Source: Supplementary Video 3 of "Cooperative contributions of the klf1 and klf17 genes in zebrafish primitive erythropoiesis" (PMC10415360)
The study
The authors use CRISPR–Cas9 to make zebrafish lacking klf1, klf17 or both. These genes encode Krüppel-like transcription factors expressed where the first (primitive) red blood cells are produced. The authors ask what each gene, alone and together, does in the formation of these cells.

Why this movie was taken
It is one of a set of four movies of blood circulation in the trunk at 48 h postfertilization: wild type, klf1 mutant, klf17 mutant and klf1-klf17 double mutant. This one is the klf17 single mutant (uy21 allele: a deletion in the coding region with an unrelated 35 bp insertion). It is a single-panel view of a live embryo that appears to be in transmitted light, with no fluorescent marker visible; dark and bright areas are therefore not a reporter signal. Most circulating blood cells at this stage are primitive erythroid cells. The frames carry no clock or scale bar, and the frame interval is not stated.

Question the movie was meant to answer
Are blood cells circulating in the trunk of a klf17 mutant embryo, and if so where, how many and how do they move?

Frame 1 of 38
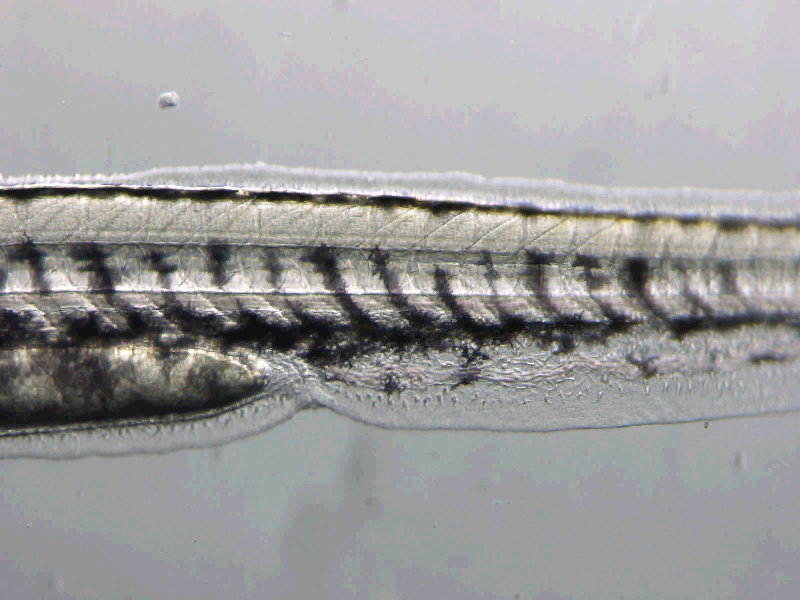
Blood in this klf17 mutant trunk should run a simple loop. The heart, toward the head beyond the yolk extension, pushes cells tailward through the dorsal aorta just under the notochord. They return headward through the caudal vein and its plexus below, while thin intersegmental vessels between the muscle blocks carry side branches up to the back and down again. At 48 h most circulating cells are primitive erythroid cells, made earlier in the intermediate cell mass. Klf factors switch on globin and other red cell genes, and klf1 is also expressed in these cells, so it could partly cover for lost klf17. The movie tests whether enough cells form and survive to fill this loop.

The trunk itself has developed well: chevron muscle blocks, a straight notochord, a tapering yolk extension ending at the vent, and thin fins. Just under the notochord, where the aorta should lie, a strip of fine lengthwise streaks runs above the dense ventral melanophore stripe, so slanting melanophores cross the vessel but need not hide it. The stripe probably hides more of the vein over the yolk extension. Behind the vent, the caudal vein region holds wavy strands running lengthwise, with a faint tint in places. These are probably files of blood cells in venous channels, perhaps smeared by flow, although vessel walls and plexus tissue could add to the texture. A single frame cannot show whether the cells move, so flow and cell number remain open.

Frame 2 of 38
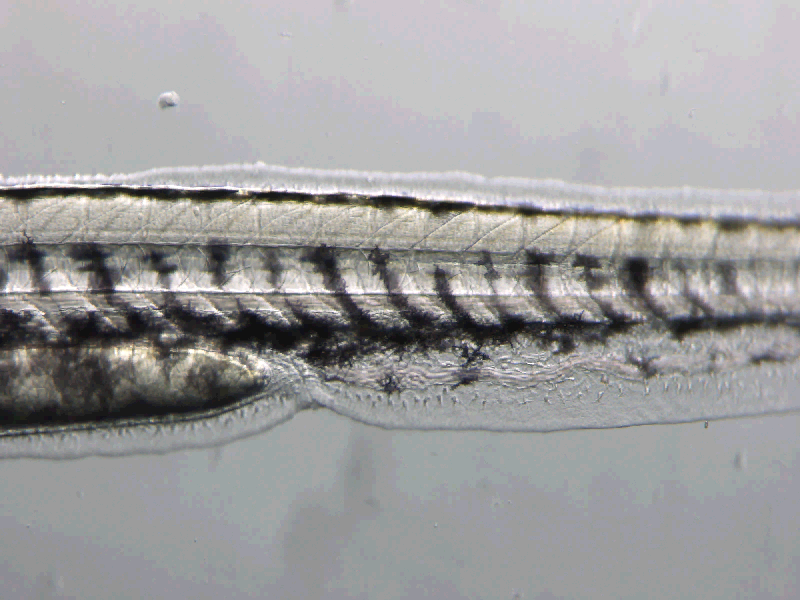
Blood cells are moving through this klf17 mutant trunk, in the caudal vein behind the vent and in the thin intersegmental vessels between muscle blocks. The lengthwise strands in the vein have rearranged, while the melanophores, muscle boundaries and fin-fold cells beside them have stayed in place. This rules out a twitch or drift of the whole embryo and points to the contents of the vessels. The strands now look smoother and more continuous along one gently winding path below the pigment stripe, as expected if many cells slide along the channel during each exposure.

In the intersegmental vessels the cells are few enough to be seen one at a time. One above the yolk extension slides ventrally, down toward the main vessels, so that segment probably already drains as a vein. Under the notochord, the aortic streaks have also changed and cannot be matched from one frame to the next, which suits fast flow.

This strengthens the reading of the venous strands as files of blood cells. Klf17 loss therefore leaves cells in circulation. Direction and speed in the two main vessels, and cell number, remain open after this step.

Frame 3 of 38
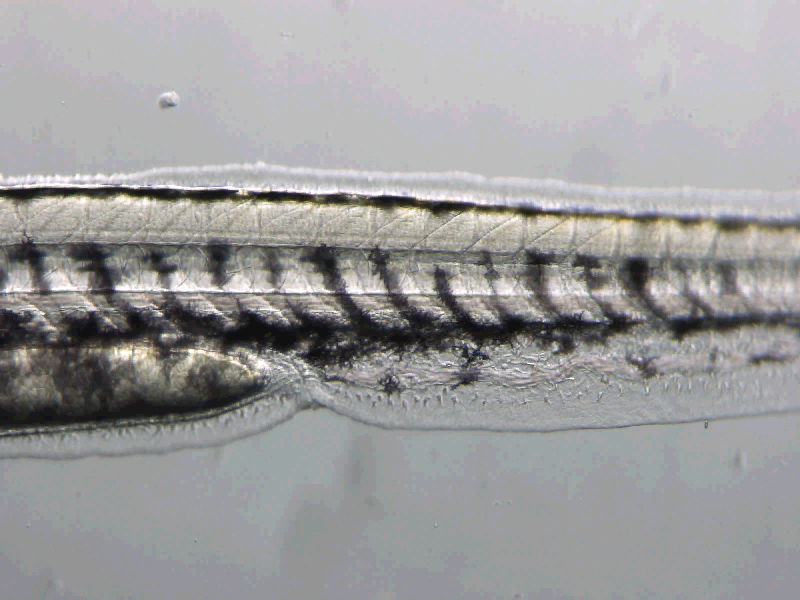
Blood cells continue to stream through the caudal vein. The fine texture inside the winding ventral channel has changed again and is now a softer, more blended band, while the channel keeps its course and the melanophores and fin-fold cells beside it stay put. Cells moving far during each exposure would smear together this way. The dorsal aorta is also smeared into lengthwise streaks, and single cells in several intersegmental vessels shift again, most clearly downward in those that drain.

Between the venous band and the pigment stripe, the wavy mesh mostly keeps its pattern. It is therefore probably vessel wall and stromal tissue of the venous plexus, so the earlier reading of all the strands as files of blood cells was too broad. A few small bright or dark spots do change place within it, probably single cells in narrow side channels.

The band's faint tint follows the channel, as expected if the cells carry haemoglobin, which absorbs light without any stain. That would mean red cells can mature at least partly without klf17, perhaps with help from klf1, but tint alone cannot measure haemoglobin. Direction in the main vessels and cell number still cannot be read in this step.

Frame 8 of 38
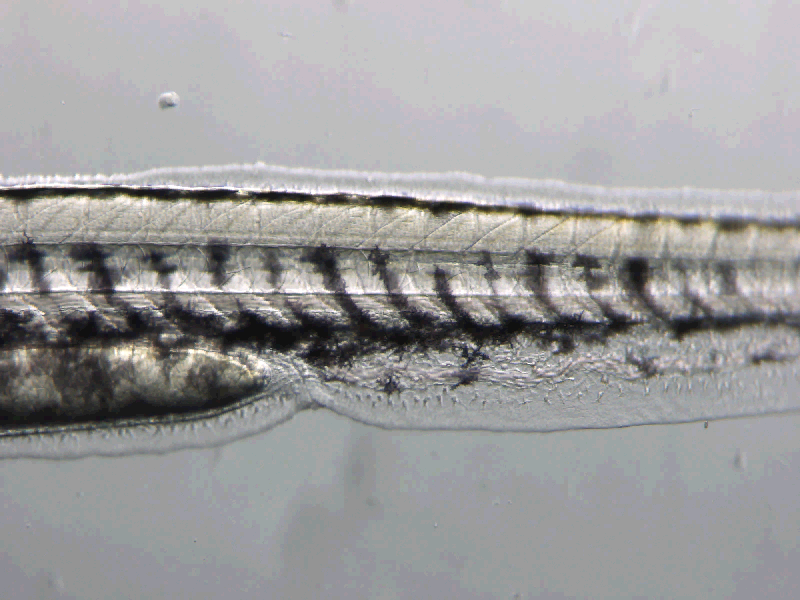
The heart drives blood through this klf17 mutant in pulses, and the dorsal aorta carries it tailward. Just under the notochord, the soft lengthwise streaks break into distinct grains midway through the interval, then become streaky again in a single step by its end. The same grains can be matched between frames: they advance tailward by about a third of a muscle block per frame, then a fifth, then only about a fourteenth before flow surges again. They are therefore erythroid cells that resolve singly as they slow between beats and smear when pushed. The notochord border, muscle boundaries and melanophores stay fixed.

In the caudal vein, the smooth band also becomes grainier and stays so at the end, so venous cells probably slow and speed up later than arterial ones. Their texture shifts headward, opposite to the aorta, as expected of the venous return. Cells in the intersegmental vessels also move, down in some and up in others.

At the slowest moment roughly ten to twelve bright grains occupy each muscle-block length of visible aorta, which suggests many circulating cells despite klf17 loss, although pigment and overlap prevent an exact count.

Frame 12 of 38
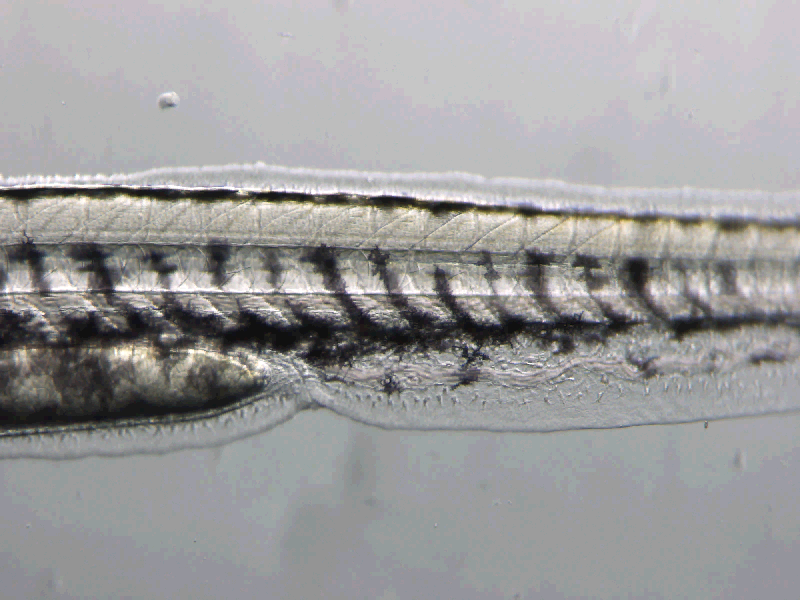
The blood in the caudal vein speeds up again after its slower phase. The separate grains along the winding channel blend into a smooth, continuous band over this interval, while the plexus mesh above it, the nearby melanophores and the fin-fold cells keep their pattern. This fits the idea that venous cells regain speed after arterial ones, since the heart's push reaches the vein through the plexus.

The dorsal aorta stays streaky while its cells are pushed too far per frame to match. Near the end the streaks shorten a little, and their pattern can again be followed tailward, by roughly four tenths of a muscle block in the last step, so the next slowing is probably beginning. No second grainy phase has appeared, so a repeating beat is not yet shown. Cells in the draining intersegmental vessels also move down faster than they did around the aorta's slowest moment, as expected if the surge reaches these side branches.

The faint tint runs along most of the visible channel, as expected if many haemoglobin-bearing erythroid cells fill it. Klf17 loss therefore leaves a well-populated venous return, possibly supported by klf1.

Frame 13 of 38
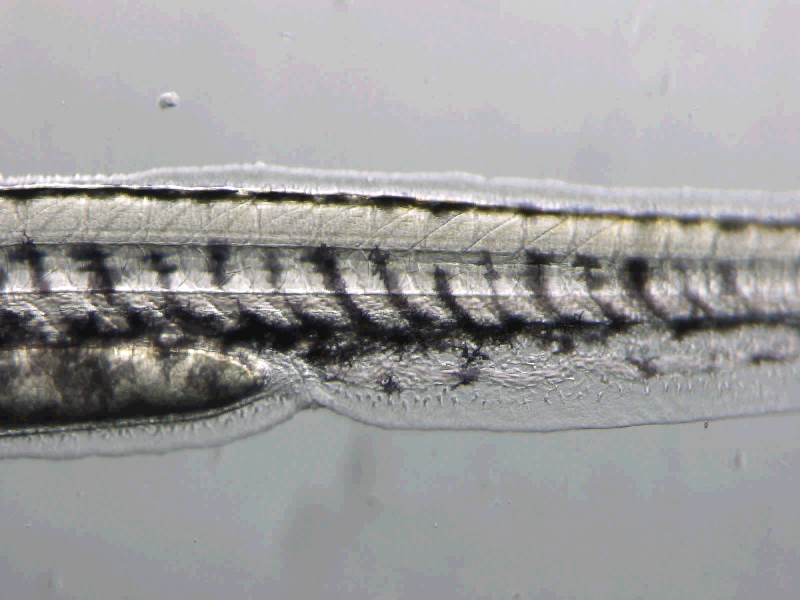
The dorsal aorta continues to lose speed, and the venous blood is probably just beginning to follow. Under the notochord, the lengthwise streaks shorten slightly and their pattern advances tailward by about a quarter of a muscle block, less than in the previous step. The notochord border and melanophores hold still, so the streaks belong to erythroid cells and not to the overlying muscle fibres.

In the caudal vein, the smooth band separates into short lengthwise dashes and wavy strands. Erythroid cells that move less during an exposure would resolve this way, as short files rather than one blur. The change is small. The fin-fold cells beside the vein do not sharpen with it, so a change in the blood explains it better than a redrawn image. A few spots within the plexus mesh also change place, probably cells in its side channels.

The vein still holds many closely packed cells, so the case for a populated circulation without klf17 stands. Whether the aorta will reach another slow phase is not yet shown.

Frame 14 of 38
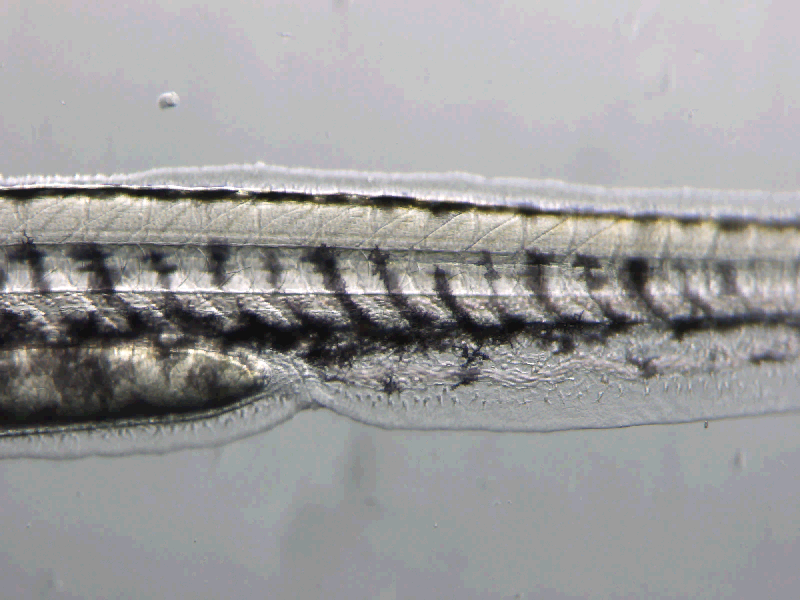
The blood in the dorsal aorta slows again between heartbeats. Just under the notochord, the strip that was lengthwise streaks one frame ago now breaks into small separate grains, while the notochord border, muscle boundaries and melanophores stay fixed. The cells still move tailward, but only by about a sixth of a muscle block in this step, and so they resolve singly. This is the same switch seen once before, about eight frames earlier, and a second grainy phase makes a repeating, heart-driven pulse more likely, although one more cycle is needed to be sure.

In the caudal vein the wavy strands persist and become sharper, so venous cells are probably slowing as well, a little behind the arterial ones. The fin-fold cells beside the vein do not sharpen, and most of the plexus mesh keeps its pattern, so the change is in the moving blood.

The klf17 mutant thus has flowing cells in both artery and vein, tailward in the aorta, with only an approximate idea of their number.

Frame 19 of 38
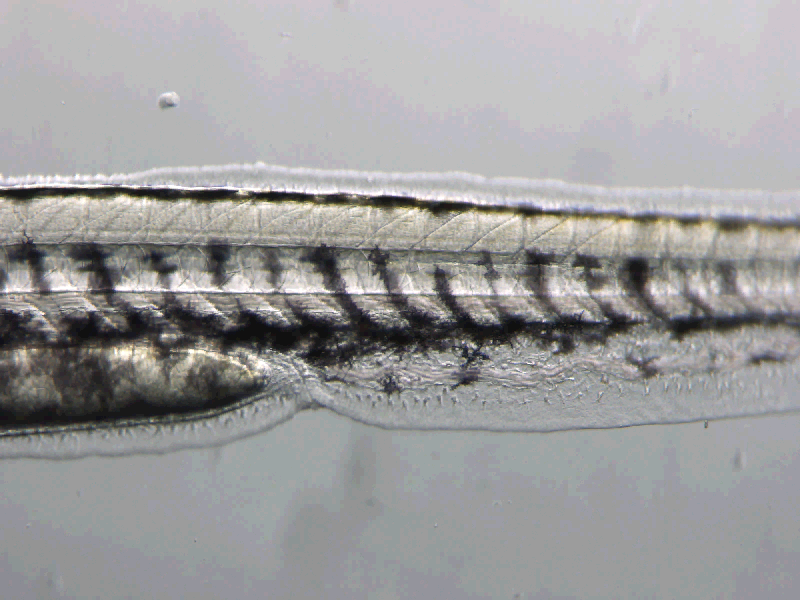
The dorsal aorta goes from its slow phase back into fast flow, and the caudal vein follows about one frame later. Under the notochord, the separate grains creep tailward by only about a fourteenth of a muscle block into the next frame, then give way abruptly to lengthwise streaks that persist. In the vein, the short wavy files stay sharp for one frame more, then lengthen into smooth, nearly parallel streams along the winding channel, while the notochord border and melanophores stay fixed. Erythroid cells pushed by a new heartbeat would blur along their paths this way.

The surge also reaches the side branches. In an intersegmental vessel just behind the vent, two cells that had been standing still begin to climb toward the back, while cells in draining vessels move down faster than before.

The aorta has now gone from streaks to grains and back twice, which strengthens the case for a heart-driven pulse. The faint tint again follows the venous streams, consistent with many haemoglobin-bearing cells. Without klf17, both main trunk vessels and their side branches therefore carry moving blood.

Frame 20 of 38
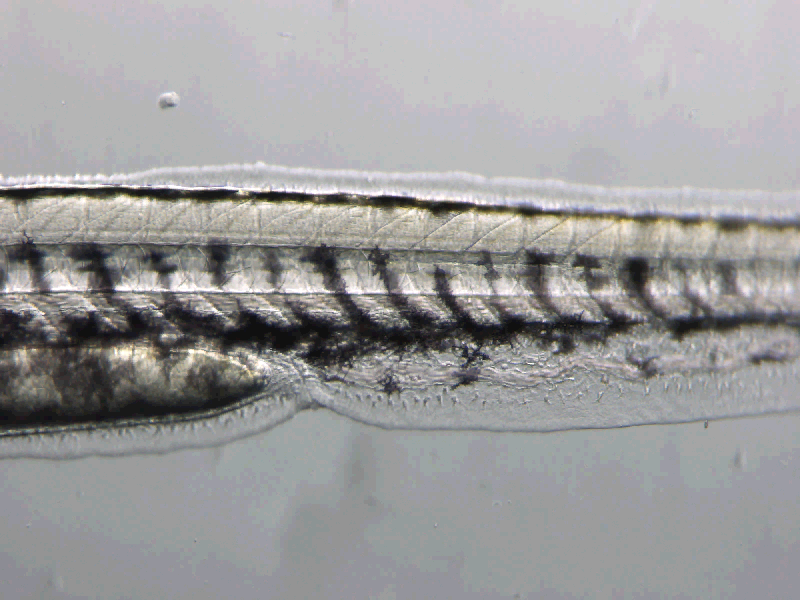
The dorsal aorta probably begins to lose speed again, while the caudal vein stays in its faster phase. Under the notochord, the streaks shorten slightly. Their pattern can now be matched weakly, moving tailward by about four tenths of a muscle block, whereas during the surge it moved too far to match. The notochord border and melanophores hold still, and the streaks themselves rearrange between frames, so they report moving cells and not the lengthwise muscle fibres over the vessel.

In the vein, the nearly parallel streams remain a soft, faintly tinted band along the winding channel, and toward the tail its lower border is clearer. Closely packed erythroid cells travelling far per exposure would merge in this way. The plexus mesh above largely keeps its pattern, and the fin-fold cells hold still.

The vein staying fast as the aorta eases fits a venous pulse that arrives a little late. The interval adds no complete new pulse, but it supports a venous return still well filled without klf17.

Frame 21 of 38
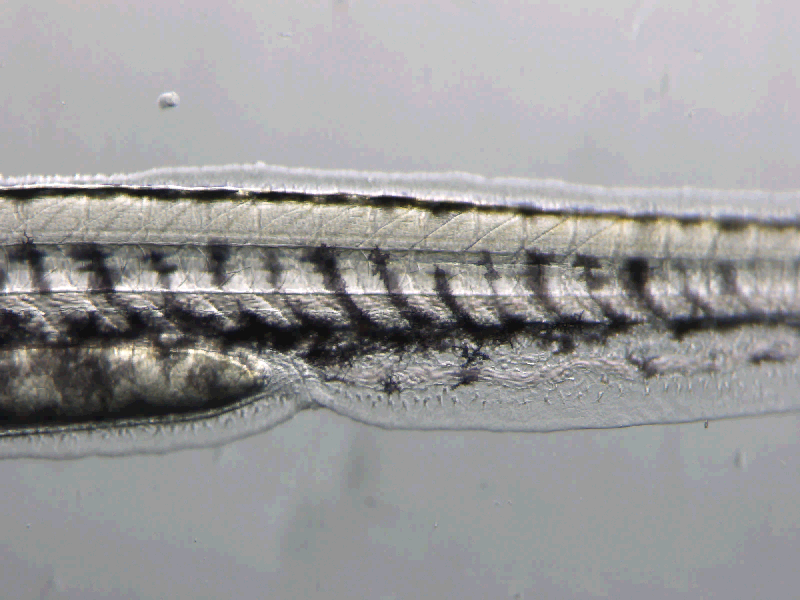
The dorsal aorta keeps slowing and the caudal vein probably starts to follow. Under the notochord, the lengthwise streaks become shorter and stronger without yet breaking into separate grains, and the cells advance tailward by about three tenths of a muscle block, less than in the previous step. This gradual loss of speed is what the aorta should show as pressure falls after a ventricular contraction.

In the vein, the soft band separates slightly into sharper, wavy lengthwise strands, as expected if closely packed erythroid cells moved less during this exposure. The whole field dims slightly in this frame, water included, which accounts for changes in the background but not for a new pattern inside the vessels. The faint tint still follows the winding venous channel.

The case for a populated, pulsing circulation without klf17 is modestly strengthened, since the aorta is approaching a third slow phase at about the spacing of the first two.

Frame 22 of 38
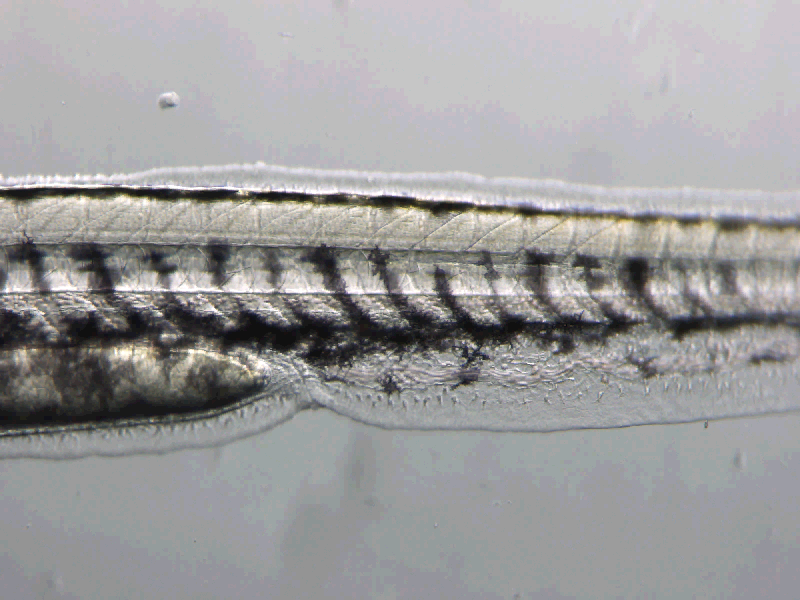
The dorsal aorta enters another slow phase between heartbeats. Under the notochord, the lengthwise streaks of the previous frame break into small separate grains, while the notochord border and melanophores stay fixed. The cells still advance tailward, but only by about a sixth of a muscle block in this step, so each resolves singly. This is the third grainy phase, about eight frames after the second, and the first came a similar interval earlier. Such regular spacing strengthens the case for a heart-driven pulse. A periodic video effect is unlikely, because the texture itself travels tailward by less and less in each successive frame before it turns grainy.

In the caudal vein, the long strands shorten into wavy files with small rounded outlines among them, probably packed cells slowing too, slightly behind the aorta.

Without klf17, cells therefore pulse through a well-filled artery and vein. About ten bright grains occupy each muscle-block length of visible aorta, a rough guide to how crowded it is rather than a cell count.

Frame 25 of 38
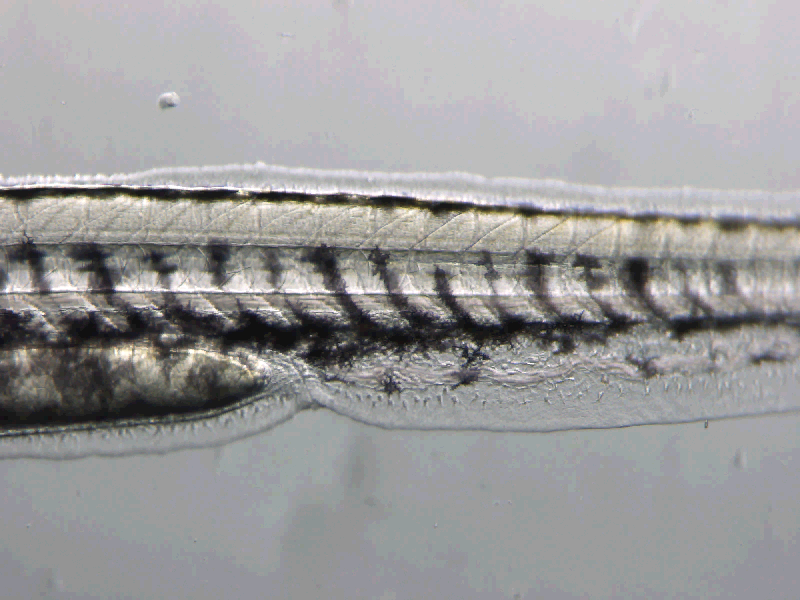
The heart delivers another beat: the dorsal aorta speeds up first and the caudal vein follows about one frame later. Under the notochord, the separate grains persist for one more frame, creeping tailward by only about a fourteenth of a muscle block, and then give way abruptly to lengthwise streaks that remain. In the vein, the wavy files break into distinct small, rounded outlines, stay sharp as the aorta surges, and then merge into smooth, faintly tinted streams. Arterial erythroid cells that almost stop between beats and are then pushed onward would look like this.

Venous cells do not come close to stopping: the venous texture still shifts headward by a substantial fraction of a muscle block per frame. The vein's smaller and later swing fits a pulse damped as it crosses the tail vessels and plexus. In other zebrafish embryos, aortic flow is likewise strongly pulsatile and venous flow much less so (PMC6294260).

Fin-fold cells and much of the plexus mesh stay crisp while the channel smooths, so the change is in the blood. The close-packed outlines also suggest that many cells circulate without klf17, although they cannot be counted exactly.

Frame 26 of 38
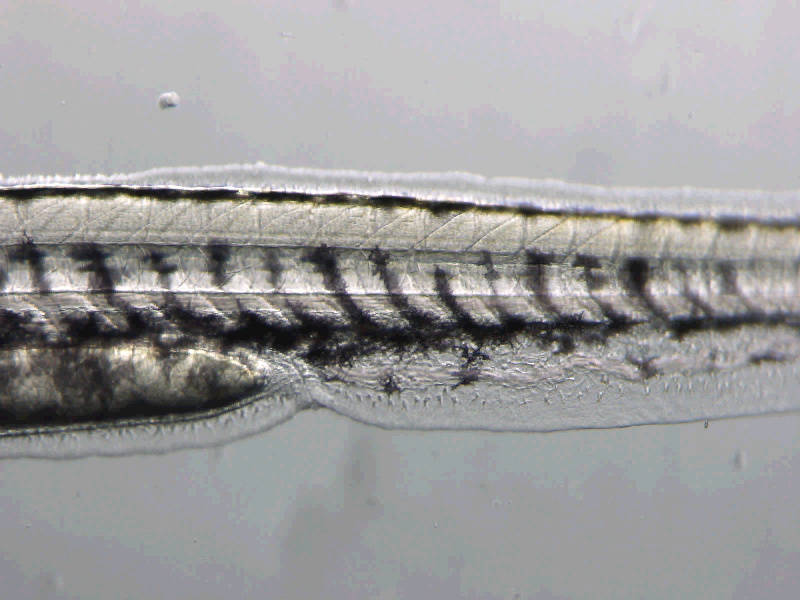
The blood remains in the fast part of the heartbeat cycle, with no new change of phase. In the caudal vein, the smooth streams rearrange slightly and blend into a softer, faintly tinted band along the same winding channel, while the melanophores and fin-fold cells hold still. Closely packed erythroid cells still travelling far headward during each exposure would merge this way.

Under the notochord, the lengthwise streaks persist without separate grains and change too much between the two frames to be matched, as expected if aortic flow has not yet slowed. If the roughly eight-frame spacing of the earlier slow phases reflects the heartbeat, the next should come around frame 30, so its absence here fits the proposed rhythm without testing it. The venous channel still appears well filled without klf17.

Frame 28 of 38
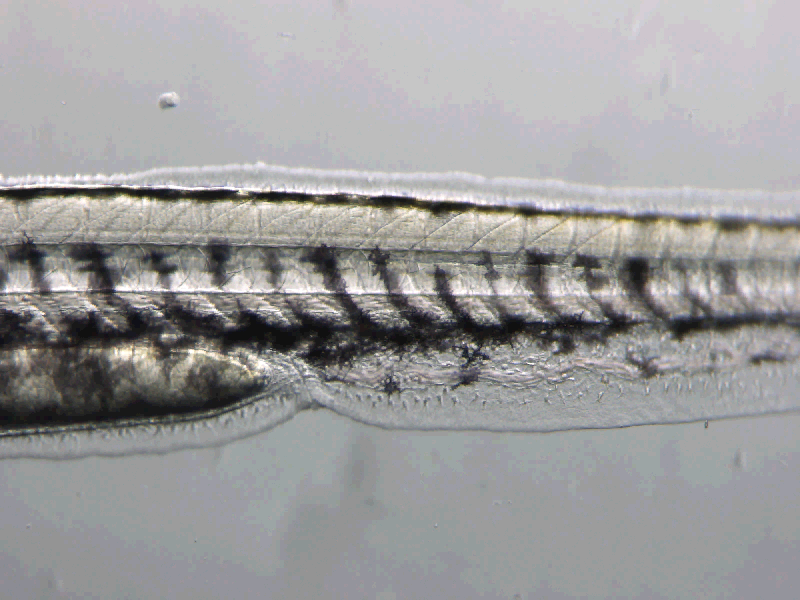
The blood stays in its faster phase through the first part of this interval, and the dorsal aorta starts to slow at the end. Under the notochord, the lengthwise streaks hold for one frame and then look shorter and coarser, especially toward the vent, without yet breaking into clear separate grains. In that last step the pattern can again be matched, moving tailward by about a third of a muscle block, whereas just before it moved too far to follow. Arterial cells are therefore losing speed ahead of the vein, at close to the time expected for a slow phase around frame 30.

In the caudal vein, erythroid cells still merge into smooth, faintly tinted streams along the same winding channel. The streams only blend and then separate slightly into parallel strands, with none of the rounded outlines seen when venous flow last slowed. The notochord border and melanophores hold still throughout.

The vein still appears well filled without klf17, and the aorta's earlier change again suits a pulse that reaches the vein late.

